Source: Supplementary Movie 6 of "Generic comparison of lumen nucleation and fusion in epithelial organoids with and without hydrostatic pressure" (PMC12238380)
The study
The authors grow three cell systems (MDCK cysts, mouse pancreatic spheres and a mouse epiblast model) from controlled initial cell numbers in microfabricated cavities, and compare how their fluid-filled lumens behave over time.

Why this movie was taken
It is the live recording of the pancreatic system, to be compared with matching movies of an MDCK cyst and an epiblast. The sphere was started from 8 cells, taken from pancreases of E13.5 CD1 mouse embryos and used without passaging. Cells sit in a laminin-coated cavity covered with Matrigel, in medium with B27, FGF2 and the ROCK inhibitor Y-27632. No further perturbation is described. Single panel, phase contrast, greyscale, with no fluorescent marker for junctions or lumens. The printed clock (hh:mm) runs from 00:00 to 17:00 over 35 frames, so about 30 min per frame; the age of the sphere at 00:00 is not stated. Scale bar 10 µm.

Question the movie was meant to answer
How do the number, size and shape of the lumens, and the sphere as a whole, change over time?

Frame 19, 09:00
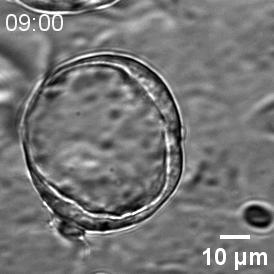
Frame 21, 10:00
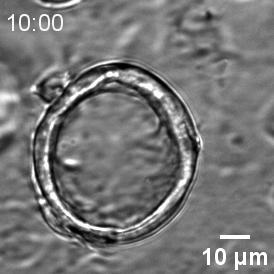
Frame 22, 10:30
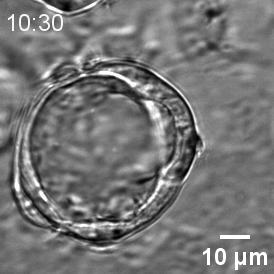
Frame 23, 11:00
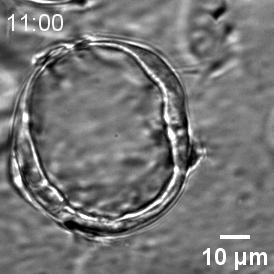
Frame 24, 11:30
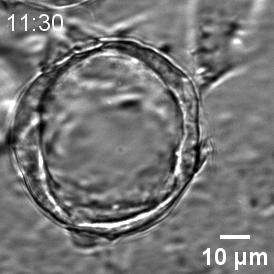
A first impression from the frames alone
The persistent 'attachment' may be an epithelial cell leaving the wall basally, not a neighbour that arrived. At 09:00–09:30 only a tiny bump marks this site. It is a sharp point at 10:00–11:30, a granular bulge at 12:00–13:30, a rounded body about 9–12 µm wide at 16:00 and a lens about 20 µm long at 17:00. It stays at nearly the same angular position for about 8 h, and no outside cell is seen travelling to it. Growth from a point within the basal contour fits slow basal emergence of a wall cell. Endocrine precursors are known to leave the pancreatic epithelium basally around E13.5, so the source tissue makes this plausible. The notes treated the site as a matrix anchor or a mesenchymal cell. A flat neighbour entering focus, a basal bleb or a growing cell outside the wall remain possible.

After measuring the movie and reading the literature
Body stuck on pancreas sphere: origin unproven
A small body sits on the outside of one growing pancreatic sphere for about seven hours, but nothing in the movie shows it coming out of the wall, and because loose outside cells are common here it is more likely, though not proven, to be a neighbouring cell.

Three tests would decide this, and none could be completed. The arrival or exit of the body cannot be followed at 30-min steps in one drifting plane. A separate boundary beneath it could not be measured: my tracer failed its control, finding dark lines almost as readily inside the body or the wall. There is no nuclear or lineage label. So the origin of the body is unresolved.

What is seen: one body on one sphere, in 15 of 15 frames from 10:00 to 17:00, within a 38-degree sector, widening from about 5 to 18 um but not steadily. The claimed start at 09:00-09:30 rests on dots that cannot be linked to it.

The first reader favoured a wall cell emerging, mainly because nothing was seen to arrive. That carries little weight here. Outside cells touch this sphere early, and at least four other basal sites carry bodies; one is present by 12:00 and gone by 14:00. An out-of-focus object lay 10-15 um away at 09:00-09:30, though it was not tracked to the site. The paper's second pancreatic example also has rounded bodies beside its wall.

By eye, a boundary runs under the body in 6 of 15 frames; in the other 9 it is not resolved, and in frames 21-24 bump and wall merge. No frame clearly shows a cell spanning the wall, but one plane could miss it. The wall pattern changed more between frames than the outside pattern around the body (mean correlation 0.30 against 0.65; 11 of 14 pairs). Against this, 3 pairs went the other way, 4 pairs kept the wall in place, no steady rotation appeared, and the windows were unequal. I count it as weak support.

I put an outside cell that settled or came into focus at 0.60, basal emergence at 0.20, and bleb, debris or a succession of objects at the rest. That the outside cell is mesenchymal is only a guess from the tissue source; the passages read mention no sorting.

The source paper does not discuss the body in the text passages, figures and supplements examined. Its other movies cannot test it. Endocrine egression from embryonic pancreas cysts is already described (PMC9352765), so even the generous reading would be one unproven case of a known event. Labelled nuclei and z-stacks would settle it.

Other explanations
Basal emergence of a wall cell (the finding), about 0.20. For: a bump flush with the contour in f21-24 where body and wall cannot be separated; width rises 5 to 18 um overall; endocrine egression is known in this tissue (PMC9352765). Against: 0 of 15 frames shows a cell clearly spanning the wall or a gap behind it; widening is not monotonic; comparable bodies occur at 4 other sites where arrival is as likely; no endocrine marker. The absence of a spanning cell is weak evidence, since the plane may miss it.
Basal bleb, debris or dying cell, about 0.10. For: granular, bright forms in f25-29. Against: present in 15 of 15 frames and ends as an 18 um lens.
Several objects in succession, or a matrix anchor, about 0.10. For: mid-angle jumps from 12 to 30 deg at f30-31 and shape changes at f32-33. Against: no empty frame between.
No body at all (pure focus artefact): below 0.01.

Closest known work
Nearest opened, in passages: PMC9352765, Syt13 and endocrine egression. Same: embryonic mouse pancreas (E14.5) cells as 3D epithelial cysts, basal exit of endocrine cells. Differs: markers and genetics identify the cells; here one unlabelled body and no seen exit. What would be left as new is only a live, single-sphere view of such an exit, and this movie does not establish it.
PMC7903752 (opened in passages): long-term imaging of pancreas organoids, including monolayer rotation; no basal exit in the passages read.
Not opened, seen in search results only: PMC11269303, PMC11996654 (endocrine delamination), PMC3167782 (pancreatic mesenchyme).

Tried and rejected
Boundary tracer, DROPPED: it found dark pixels under the body in 0.98 of positions, but also 0.75 when moved to mid-wall, 0.73 near the lumen and 0.83 inside the body (background 0.20), so it cannot show a separate basal boundary. The un-searched flank chord was dark in body and flanks alike and does not discriminate either.
Wall-against-outside correlation: kept only as weak support, because of the unequal windows, moderate validation and contrary pairs.
Hand-read wall thickness at -45 deg swings 1.4-9.5 um; focus is a confound.
Outline by local standard deviation took in debris and failed at f31. First script failed on import. Mean intensity is stable over f13-35.

